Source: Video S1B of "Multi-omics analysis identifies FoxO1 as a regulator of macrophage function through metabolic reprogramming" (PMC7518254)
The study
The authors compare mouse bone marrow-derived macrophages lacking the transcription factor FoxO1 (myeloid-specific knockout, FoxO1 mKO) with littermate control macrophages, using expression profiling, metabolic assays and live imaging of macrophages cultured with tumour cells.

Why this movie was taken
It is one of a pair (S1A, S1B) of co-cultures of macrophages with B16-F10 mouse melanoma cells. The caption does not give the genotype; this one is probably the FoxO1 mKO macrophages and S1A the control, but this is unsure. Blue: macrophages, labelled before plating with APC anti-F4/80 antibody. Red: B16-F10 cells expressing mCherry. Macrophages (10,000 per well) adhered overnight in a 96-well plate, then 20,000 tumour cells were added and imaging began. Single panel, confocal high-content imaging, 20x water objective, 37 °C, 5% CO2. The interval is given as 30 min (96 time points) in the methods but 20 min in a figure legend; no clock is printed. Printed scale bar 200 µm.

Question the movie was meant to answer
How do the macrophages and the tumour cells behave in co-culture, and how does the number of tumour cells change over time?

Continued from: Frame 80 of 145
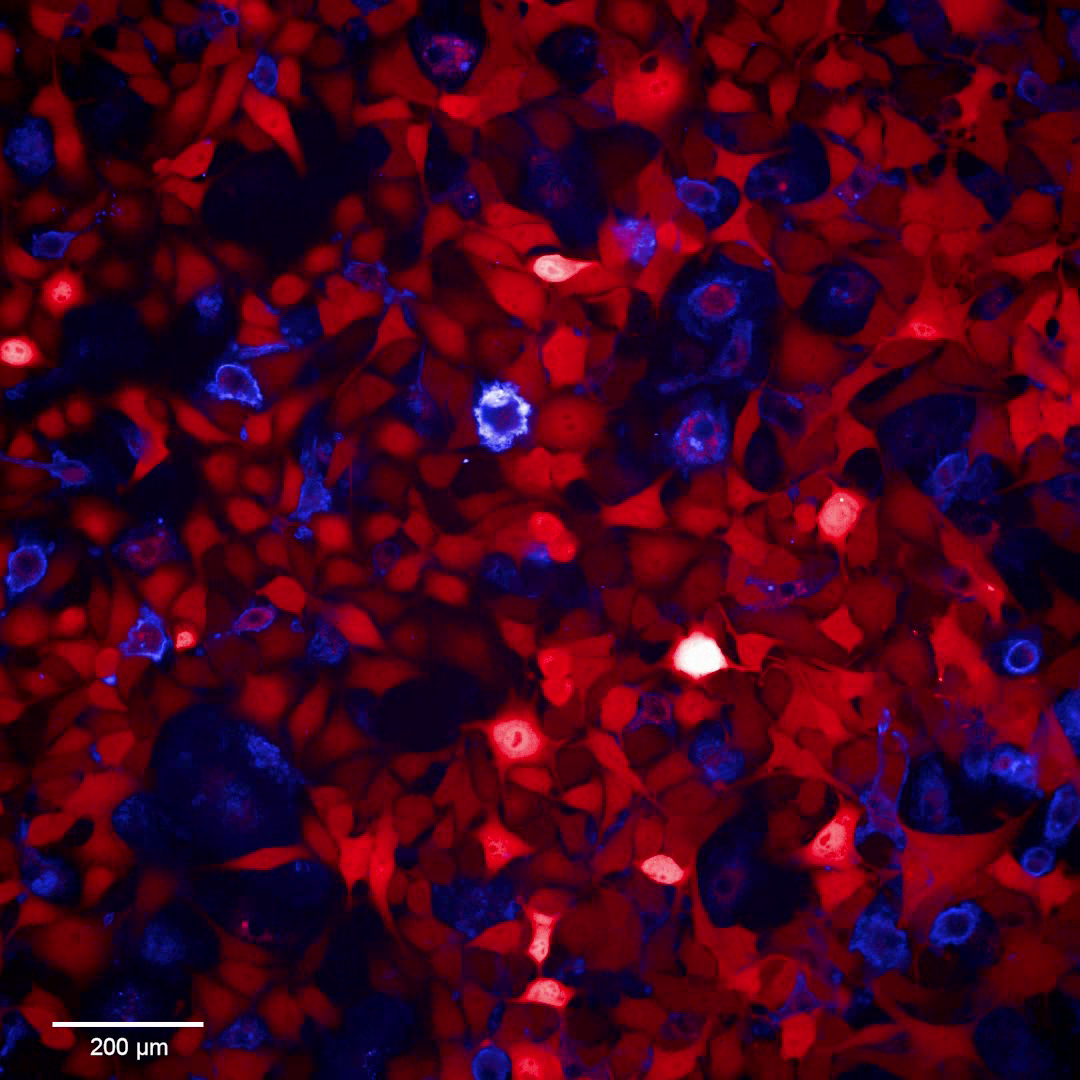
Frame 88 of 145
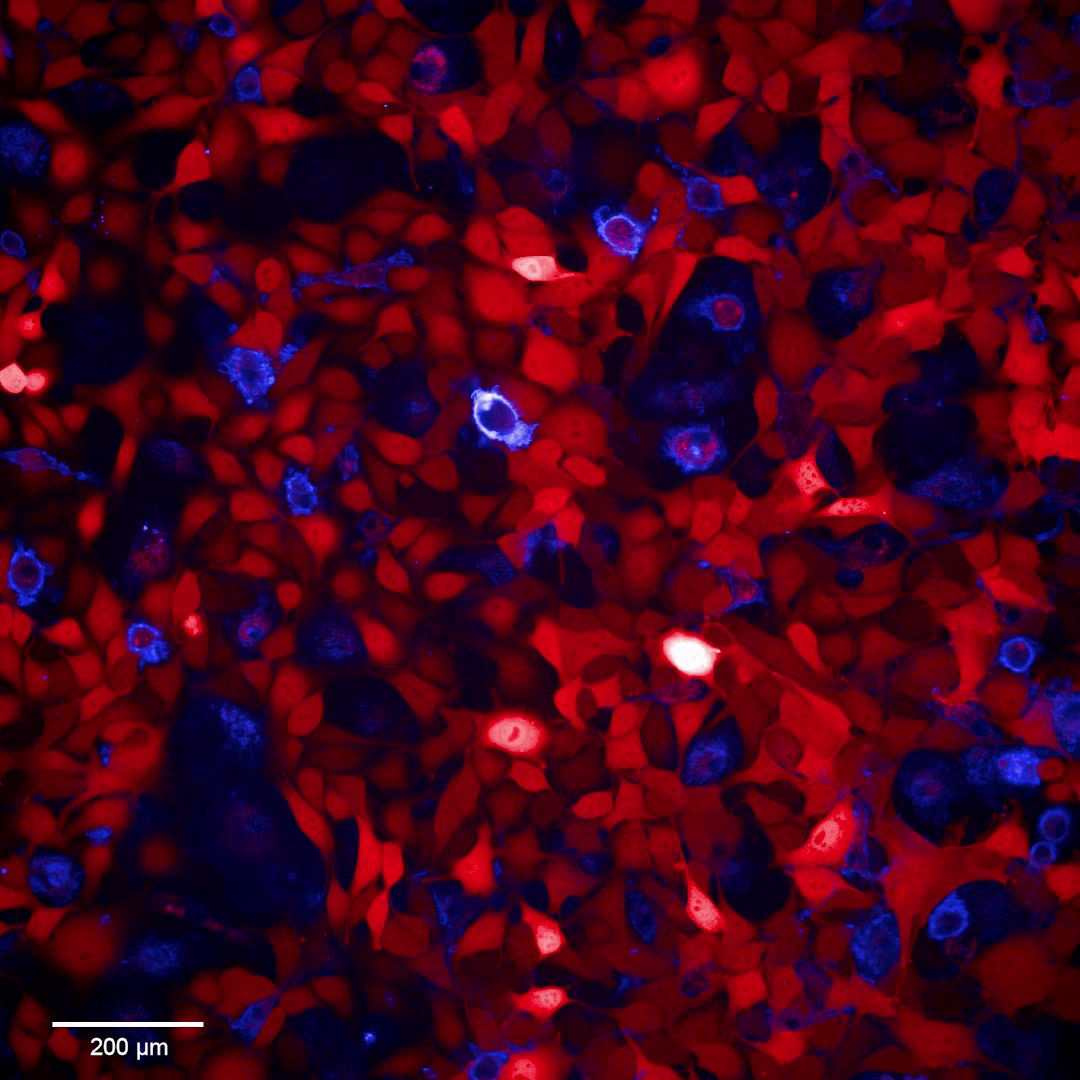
The melanoma layer is still adding cells, and daughters return quickly to an adherent shape. Right of centre, a bright, round B16-F10 cell becomes two-lobed, then two separate speckled cells, best read as another division. The daughter pair above the large bright cell parts and flattens into polygons, confirming that division succeeded. The two-lobed cell touching a macrophage also parts into two bodies that become angular, so division went through despite that contact. The brightest melanoma cell shortens to an oval, still single.

The macrophages trade space with the tumour cells rather than clearing them. At the lower left, a melanoma cell bridging two macrophage sheets withdraws, and the dark area becomes continuous there; this fits spreading or overlap, with fusion unproven. Right of the lower centre, another macrophage-filled gap shrinks as tumour cells occupy its margin. The brightest macrophage gathers its fringe into a one-sided ruffled lobe, probably by localised actin assembly. The small mottled cell remains uneaten. Tumour cells hold a steady share of the field, about 55%.

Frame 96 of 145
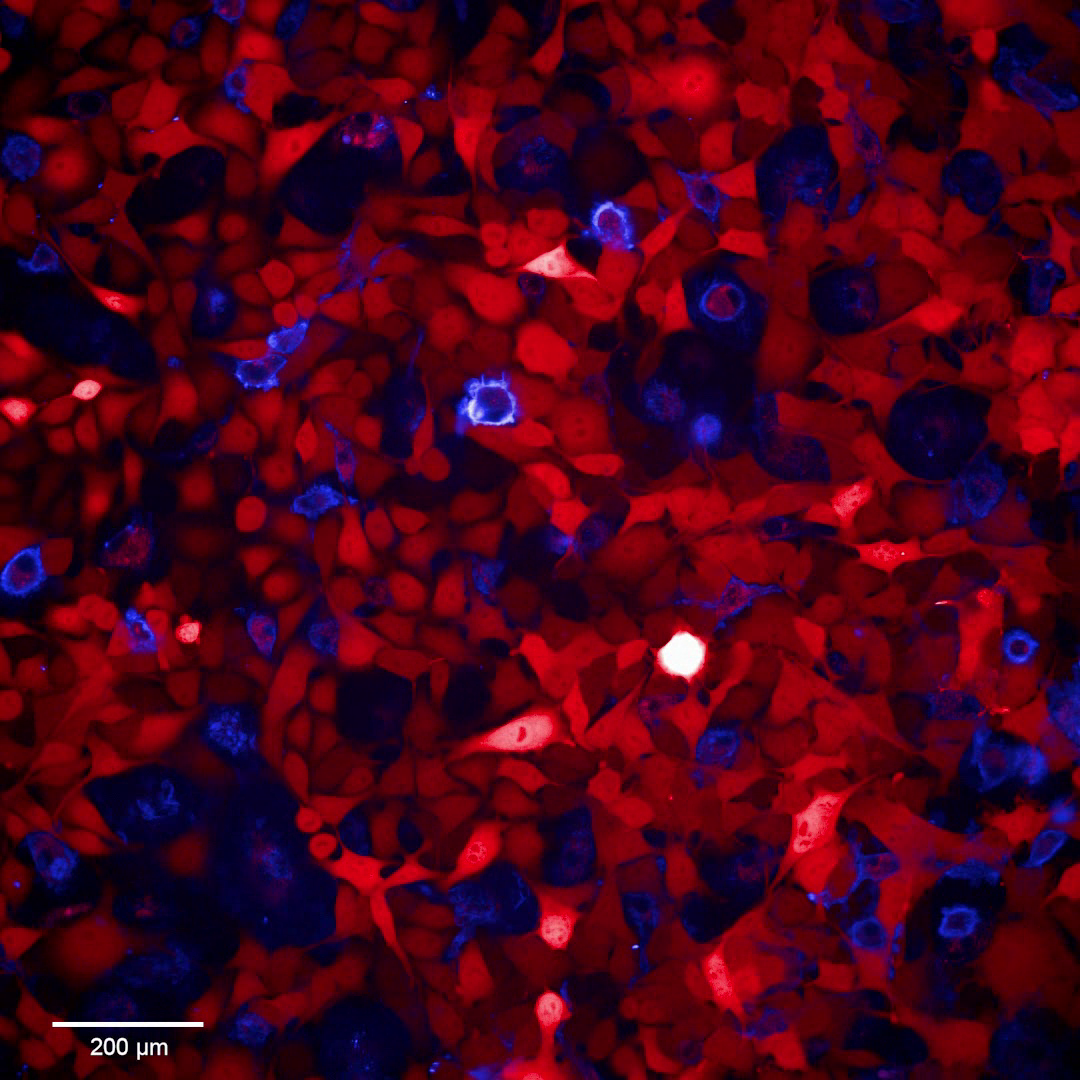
The melanoma cells keep expanding their foothold by dividing, then parting and spreading, and their share of the field rises from about 55% to 60%. The speckled daughters right of centre move apart and become polygonal, and the bright pair near the left edge also separates. Two small, round, adjoining cells beside the lower-left macrophage area are probably new daughters. The large bright cell below the centre stretches into a tapered spindle. The brightest cell becomes angular, then rounds over about two time points without dividing, again suggesting reversible detachment.

The lower-left macrophage area resolves into sheets with separate borders, favouring overlapping cells over one giant cell. A macrophage carrying mCherry specks travels further down from the upper edge with them, behaving like an active cell slowly digesting debris. Right of centre, another speckled macrophage loses its spread fringe and becomes a small, smooth F4/80-positive ball that blurs as it leaves the focal plane; contraction with detachment, or death, could explain this. The mottled tumour cell remains uneaten.

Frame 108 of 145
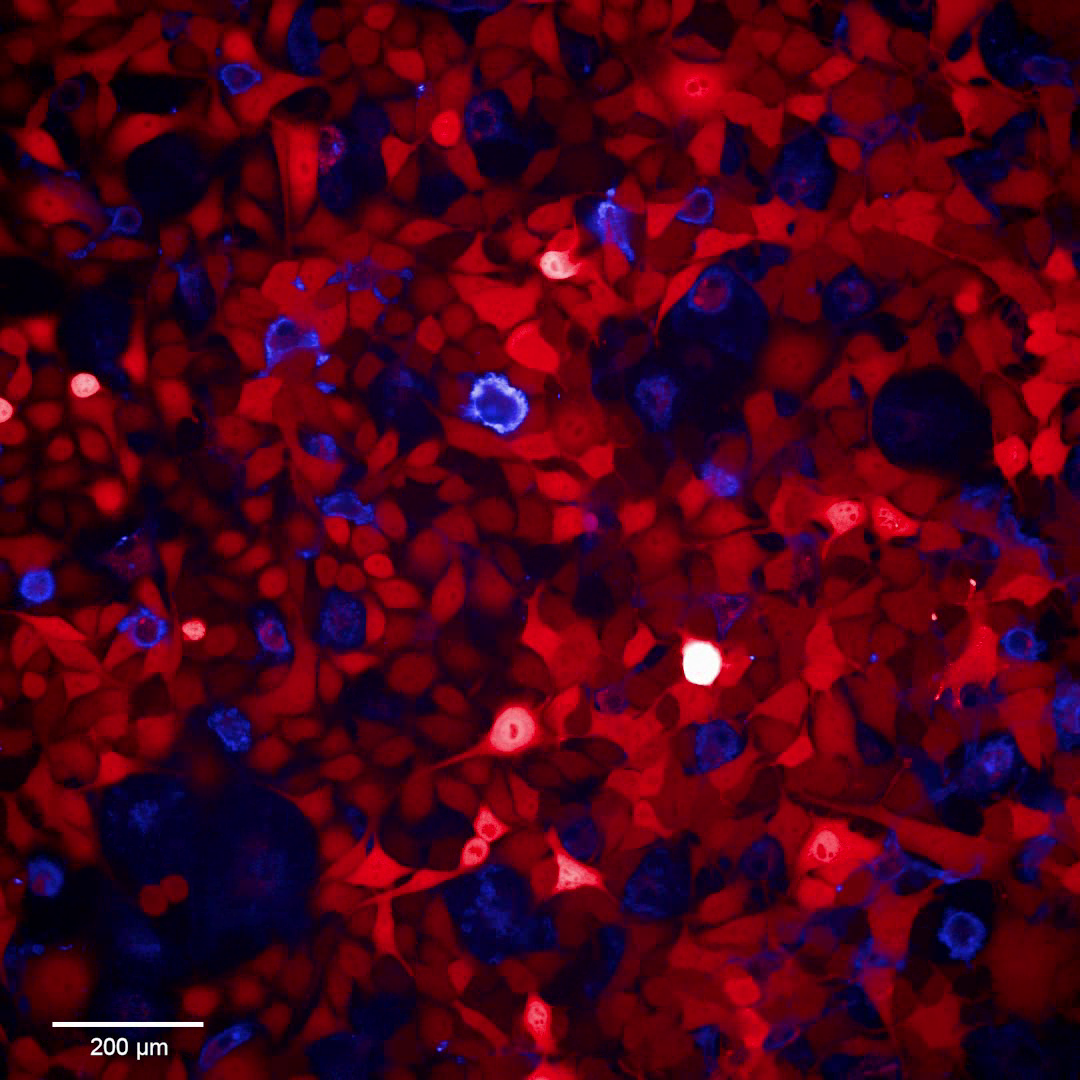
A macrophage now handles a tumour-derived or tumour-filled body, the best engulfment candidate so far. Below right of the brightest macrophage, an F4/80-positive patch under a melanoma cell rounds into a small ring with an mCherry-positive core. Over the next few time points this body shrinks, loses most of its F4/80 and presses against a flat neighbouring macrophage. It could be a rounded, perhaps dying, macrophage full of tumour material that its neighbour is taking up, or a tumour fragment wrapped by macrophage membrane. The intact melanoma cell beside it stays adherent.

The melanoma layer is still renewing itself. Below the centre, a bright B16-F10 cell draws in its ends, rounds up with a dark, plate-like band, then becomes two adjoining daughters. Another melanoma cell, wedged between the lower-left macrophage sheets, rounds and becomes a pair, best read as division there rather than uptake. Near the right edge, a large melanoma cell shortens and shows bright beads at the tips of thin processes, which fits retracting arms more than injury. The brightest cell stays single.

The small F4/80-positive ball right of centre probably reopens into an irregular cell, weakening the death reading. The mottled cell remains uneaten.

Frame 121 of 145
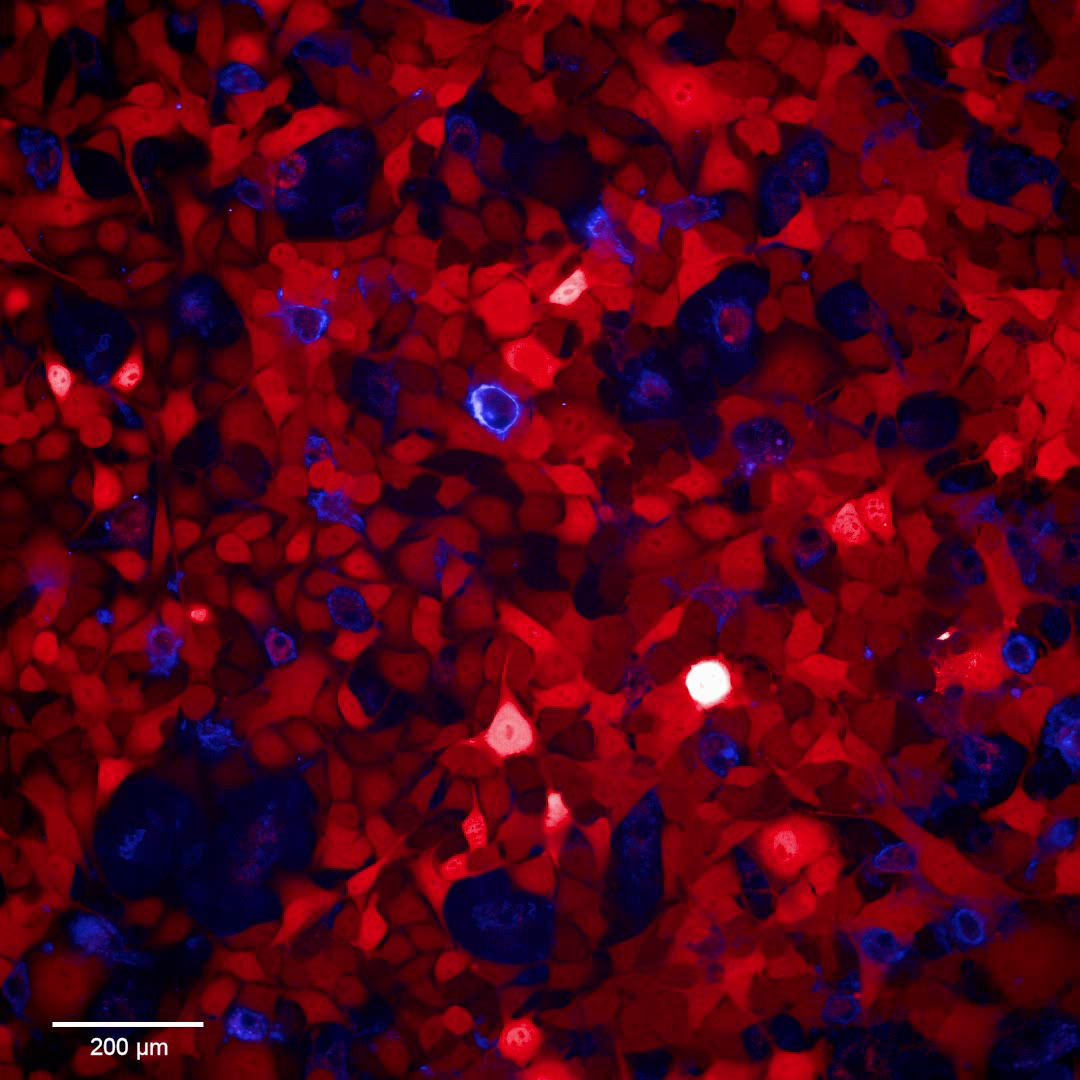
The small mCherry-positive sphere now lies within the outline of its neighbouring macrophage, with F4/80 signal around it, and moves with that cell. This supports engulfment of a rounded body or fragment, though a z-section would be needed to prove full enclosure.

The melanoma cells are turning fresh divisions into polarised, moving cells and reach about 67% of the field, up from 61%. The daughters below the centre part and stretch into thin, speckled spindles, while their triangular neighbour narrows, shifts upward along the macrophage border and shortens. The large bright cell mostly withdraws its old tail and grows a new process the opposite way, probably as actin assembly and contractility switch ends. The brightest cell turns angular, then rounds again, still single. The pair between the lower-left sheets flattens into a wedge along their seam, so it was not eaten, and the sheets again look like neighbours.

The large flat macrophage at the right contracts and tumour cells occupy its margin. A macrophage right of centre reveals bright F4/80-positive inclusions, probably endocytic vesicles or phagosomes. The cell near the right edge re-extends several arms with bright tips, so it is alive and motile. The mottled cell looks smaller only at the latest time point, which focus could explain.

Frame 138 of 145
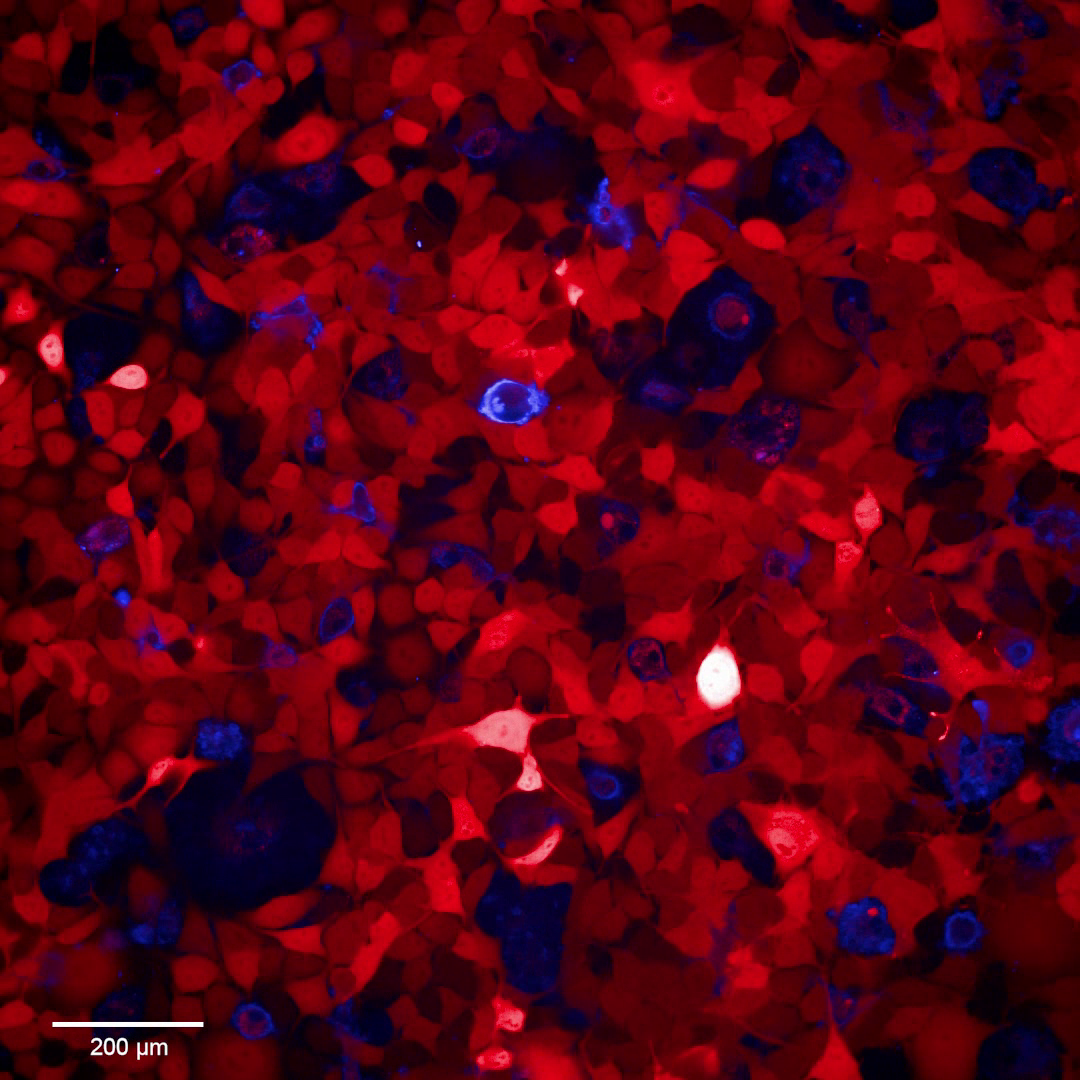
The melanoma cells are still outpacing losses, and their share of the field rises from about 67% to 73%. At the left, beside a speckled macrophage, a B16-F10 cell rounds up, splits into two small daughters, and these re-spread within about two time points. A cell at the lower edge rounds and divides, and one of the two speckled cells right of centre does the same; both descend from divisions seen earlier, so these lineages have completed a full cycle beside macrophages. The bright cell below the large bright one shrinks from view and returns as two bodies, one curved around a macrophage; division partly out of focus fits best. Above the brightest macrophage, a grainy melanoma cell loses its nuclear outline and becomes two bodies, also best read as division.

A macrophage at the lower right gains a compact mCherry inclusion within one time point and keeps it, a real late acquisition. The small sphere remains inside its macrophage. Right of centre, the many mCherry puncta are probably not new, because the macrophage they seem to belong to has carried specks since the start.

The mottled cell regains its size, then collapses to a speck without visible engulfment, supporting slow death. The lower-left macrophages separate further, again favouring neighbours over fusion.

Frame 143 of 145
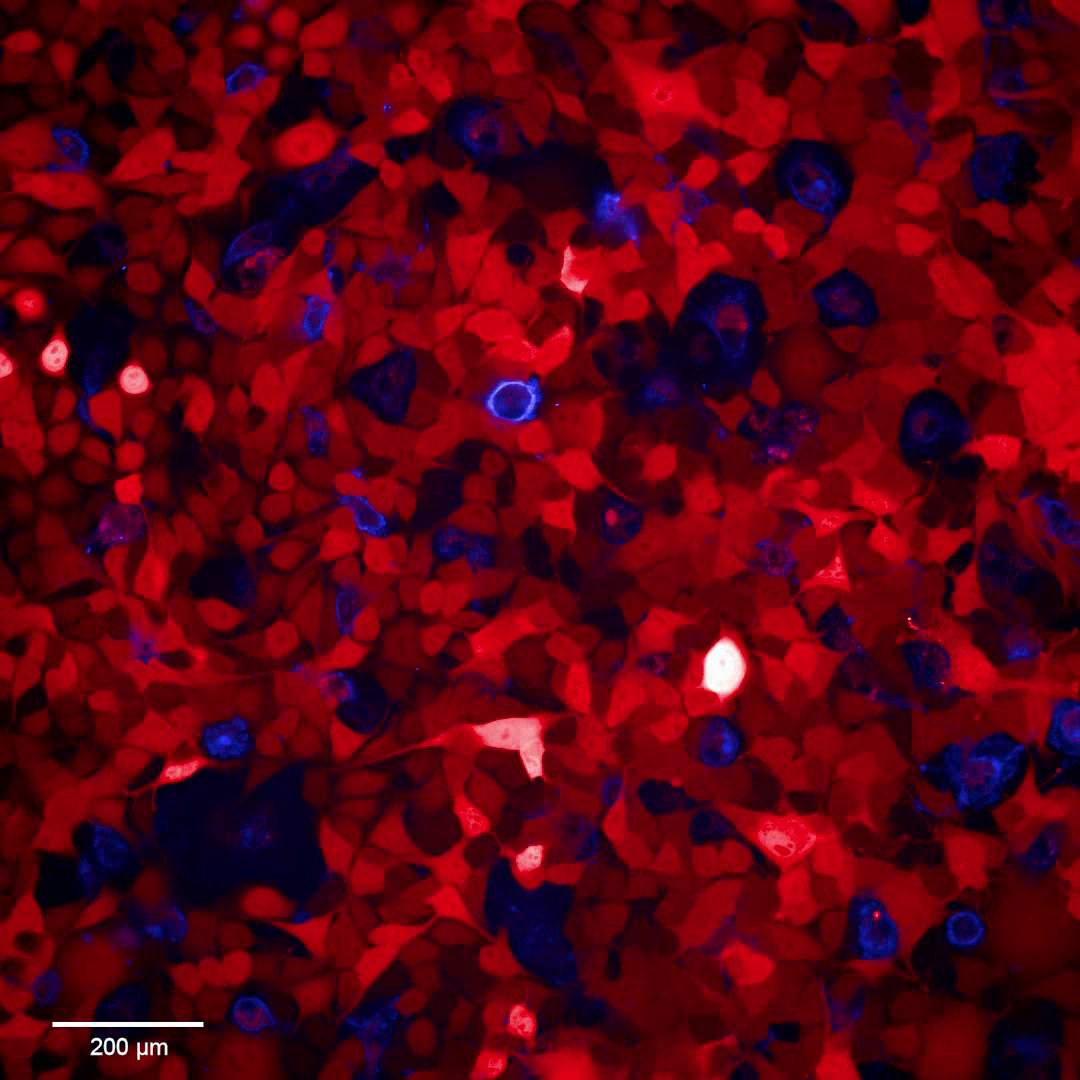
The melanoma cells end the recording still dividing and re-spreading in a dense layer, about 73% of the field, so whatever killing occurs here has not visibly controlled them. Right of centre, one of two stacked bright B16-F10 cells becomes two round daughters, which flatten again within about two time points. The two bodies above the brightest macrophage become angular and adherent, as daughters do after mitosis. The broad downward arm of the large bright cell below the centre is a separate small cell with its own nucleus, overlapping it; the large cell itself has still not divided.

The macrophages remain active. The brightest one smooths its rim, extends a lobe and withdraws it within about two time points, with no visible uptake. Another, left of centre, narrows from a sheet draped over tumour cells, probably by contraction. The puncta-filled macrophage becomes compact and keeps its inclusions, the one at the lower right keeps its bright spot, and the mCherry sphere still sits inside its macrophage, all consistent with slow digestion.

In the paired movie S1A, tumour cells also come to fill most of the field, from about 19% to 65% against 21% to 73% here. One field of each therefore shows no clear genotype effect.

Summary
The co-culture pits melanoma growth against macrophage clearance, and growth prevails. The file repeats many images: 82 are distinct and about four seem skipped, so it covers roughly 28 h (20 min interval) or 42 h (30 min). At the start, B16-F10 cells are round, separate and newly settled among adherent macrophages. By frame 26 (5 to 7.5 h) they have spread into spindles and polygons, probably through integrin adhesion and actin-driven protrusion. They then round up, divide and re-spread repeatedly, even against macrophages, and form a nearly continuous layer by frame 96 (19 to 28 h).

The macrophages change from F4/80-rimmed, compact cells to mostly thin sheets with puncta near the probable nucleus. They ruffle, probe and contract. Strongly F4/80-labelled area falls from about 17% to 3% of the field, and similarly in S1A, so it reports label loss by uptake, degradation or bleaching at least as much as cell number. Whole, healthy melanoma cells are not seen to be eaten. One small rounded mCherry-positive body does end up inside a macrophage (frames 100 to 143), and one mottled tumour cell shrinks away slowly.

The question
Mostly answered for this field. Macrophages touch, drape over and separate from melanoma cells, usually leaving them intact. Tumour-covered area rises from 21% (frame 1) to 34% (26), 43% (53), 60% (96) and 73% (143); the early gain is largely spreading. Automated detections rise from 256 to 619, about 2.4-fold, an underestimate where cells overlap. Four intervals between successive divisions in followed lineages last 30 to 38 imaging intervals, 10 to 13 h or 15 to 19 h. If every cell cycled like that, numbers would rise about fivefold; the gap could be undercounting, a slow start, arrest or some loss, and needs tumour cells alone. In other work, macrophages engulfed few B16 melanoma cells, about 5% against 42% for a lymphoma line [PMC6906263], which fits the scarcity of engulfment here. S1A, presumably the control, behaves similarly (19% to 65% of the field, 218 to 518 detections), so one field of each shows no clear genotype effect.

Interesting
1. Some macrophages become extremely flat, and the lower-left area spans several tumour-cell widths (frames 26, 96). Melanoma cells later wedge into its seam and the macrophages part (frames 108 to 143), so overlapping neighbours are more likely than fusion. Membrane and nuclear dyes, or two differently labelled macrophage populations, would settle it. Absolute sizes need care: by the printed scale, rounded tumour cells would be about 45 µm across, implausibly large.

2. mCherry inclusions have several origins. One macrophage right of centre carries specks from frame 1, too early for much killing, so earlier debris or autofluorescence is likely. Another enters the field already loaded (frames 70 to 80). Two gains occur in view: the rounded body with an F4/80 rim that ends inside a neighbour (frames 100 to 113), and a lower-right inclusion (frames 130 to 131). Scavenging of dying cells, perhaps including macrophages, fits better than predation, but nibbling (trogocytosis) is possible. Test with a death dye, a pH-sensitive tumour label, LAMP1 staining and z-stacks.

3. The brightest melanoma cell repeatedly rounds and re-spreads, and the large bright cell below the centre keeps an interphase nucleus once it comes into clear view; both stay single while neighbours divide, some lineages twice. They could be arrested or polyploid. I am fairly sure of non-division, unsure of cause; the brightest is saturated, so its mCherry level cannot be followed. A FUCCI reporter and a DNA dye would test this, with macrophage-free cultures showing whether contact matters.

